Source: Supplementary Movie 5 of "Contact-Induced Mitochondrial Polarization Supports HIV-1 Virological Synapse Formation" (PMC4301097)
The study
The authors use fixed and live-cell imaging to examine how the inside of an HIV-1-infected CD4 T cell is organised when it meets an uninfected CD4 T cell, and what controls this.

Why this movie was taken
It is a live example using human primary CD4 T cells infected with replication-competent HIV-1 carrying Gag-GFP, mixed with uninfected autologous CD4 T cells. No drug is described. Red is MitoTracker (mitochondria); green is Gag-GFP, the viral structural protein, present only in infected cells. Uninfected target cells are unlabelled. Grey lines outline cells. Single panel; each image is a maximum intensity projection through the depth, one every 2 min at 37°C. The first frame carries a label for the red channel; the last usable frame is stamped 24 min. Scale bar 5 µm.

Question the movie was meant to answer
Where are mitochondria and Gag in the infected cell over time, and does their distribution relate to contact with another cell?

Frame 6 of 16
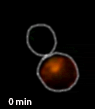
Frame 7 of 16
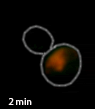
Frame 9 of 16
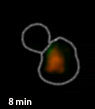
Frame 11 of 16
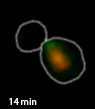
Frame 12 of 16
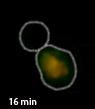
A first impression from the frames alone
The infected cell may be holding its target by a uropod-like pole, not by a newly built synaptic face. Seen: from 8 min, most clearly at 14 min, the infected cell is ordered from the junction as Gag patch, mitochondrial mass, then a large region nearly empty of both labels (probably the nucleus). It is stretched on this axis and contacts the target at its narrow end; at 8 min it also has a waist. Mitochondria were already shifting at -2 min. Established: migrating T cells carry mitochondria and the microtubule-organising centre behind the nucleus, toward the uropod, and Gag can gather at the uropod. Inference: the cell may have been acquiring migratory front-rear polarity, with the target stuck to its rear. That would explain both the early shift and the narrow contact without contact instructing the organelles. Against it: the cell is nearly round at -2 and 0 min.

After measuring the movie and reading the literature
Infected cell's narrow grip probably not a uropod
One HIV-infected T cell did line up virus protein, mitochondria and an emptier region behind its point of contact, but the lining-up appeared at the first touch and the narrow end only about 12 minutes later, which fits a response to contact better than a migrating cell's ready-made tail, although no tail marker was filmed.

What cannot be tested comes first: no uropod marker, centrosome, nucleus or depth was recorded, and nothing was filmed between -2 and 0 min. Whether the contact pole is a uropod, and whether touch caused the polarity, is therefore inferred from order of events.

Migrating T cells carry mitochondria and the centrosome toward a rear protrusion, the uropod. The first reader proposed that this infected cell holds its target by such a pole.

The layout is real in this one cell. At 14 min Gag is nearest the junction, mitochondria behind it, and the far third holds 5% of red and 12% of green. Stretch is slight: aspect ratio at most about 1.3, circularity at least 0.94, against a published cut-off of 0.8 for polarized cells.

The sequence disfavours a ready-made tail. Before contact the bright mitochondria do not point toward the later junction (-0.40, 0.04 radii); at 0 min they do (0.38). The narrow end and axis alignment come only from 12 min, while mitochondria leave the proximal third, from about 51% to 21-26%.

Recruitment after touch occurs in 4 of 4 stable live pairs, and direction is lost on release in 3 of 3 that separate; the 1 transient-contact cell shows none. A sustained taper is seen in 1 of 4.

Some measurements speak against this reading. Bright mitochondria were as far off-centre before contact (0.40, 0.39) as at 0 min (0.39), only in another direction, and after release they remain 0.24 and 0.20 off-centre. A prior asymmetry that rotated is not excluded. In Movie 2 mitochondria are compact before touch. The paper's control infected primary cells are motile (Fig. 6F/G), so migratory polarity is plausible in this population. Peeling as the cause of the taper is an inference, with no sustained equivalent in the other pairs.

The source paper raises the uropod alternative and argues against it for round cells, supported by low polarization of unconjugated infected cells (Fig. 1C). All six figures and the supplement were viewed; none shows this cell's shape. Uropod-held contacts are established for polarized T cells in PMC2965768, and relocation of a uropod to a target is proposed in PMC5068534. What is new is only the order of events in one cell.

Verdict: layout confirmed, early shift not confirmed, ready-made uropod not supported but not excluded, idea already published.

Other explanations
A. Existing rear pole or uropod catches the target: about 12%. For: Llewellyn 2010 with markers; the source paper's control infected primary cells move about 0.05-0.09 um/s (Fig. 6G), so they are motile; bright mitochondria were already off-centre before contact. Against: direction not toward contact before touch, wide contact end at first, circularity >=0.94 versus their <0.8 cut-off.
B. A rear pole is built at, or relocated to, the contact: about 18%. For: axis alignment and taper at 12-20 min, Gag at the tip. Against: mitochondria drift to mid-cell; net displacement about 10 px (about 3 um) in 20 min, with no stage correction. Not excluded without PSGL-1/CD43.
C. Drawn outline or display artefact: could account for the fine taper (about 25%), unlikely for the order. Against: late taper holds over thresholds and axis jitter; top-quarter position ignores linear rescaling.
D. Rotation of an already polarized cell, including polarity hidden along z: contained within A, not excluded by projections.

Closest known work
PMC2965768 (Llewellyn 2010, opened in passages) is nearest: Gag co-polarizes with PSGL-1 (96%), CD43 (100%) and MTOC (96%) in polarized primary T cells; most new contacts form at the uropod; held over 20 min; Gag patches also move to a forming uropod. Same: Gag-loaded rear pole holds a target. Differs: cells chosen as polarized, uropod markers used, mitochondria not in passages read.
PMC5068534 (opened in passages): anti-LFA-1 beta2 beads actively recruit the MTOC in infected cells; anti-ICAM-1 beads bind a domain that 'may be the uropod'; proposes relocation of the uropod to the target. Differs: beads and MTOC.
PMC4301097 (source, opened): contact-triggered reading.
PMC6334456 (opened by keyword): nothing on uropods in the passages returned.
PMC3848349, PMC3847893, PMC3164651: not opened, abstract openings only.
Left as new: only the order, in one cell, of recruitment first, then taper with mitochondria drifting to mid-cell.

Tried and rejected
Early shift at -2 min: no bias along the later contact axis, but off-centre size is equal to that at 0 min. Narrow end at capture: ratio about 1, imprecise. Sustained taper in Movies 2-4: not found. My own first claim that mitochondria disperse after release: kept for direction, narrowed for size. My first statement that Movie 2 could not be measured was replaced by a measurement; it has 1 identification gap (frame 5) and several touching cells. Controls: circularity gives 0.97 for a disc and 0.71 for a 40x15 ellipse; bias reaches about 0.6 in Movie 3 and stays near 0 in Movie 6. Movie 6 lacks a stable contact, so its null does not test what a stable contact elsewhere on the cell would do. Movie number 5 is probable, not certain.

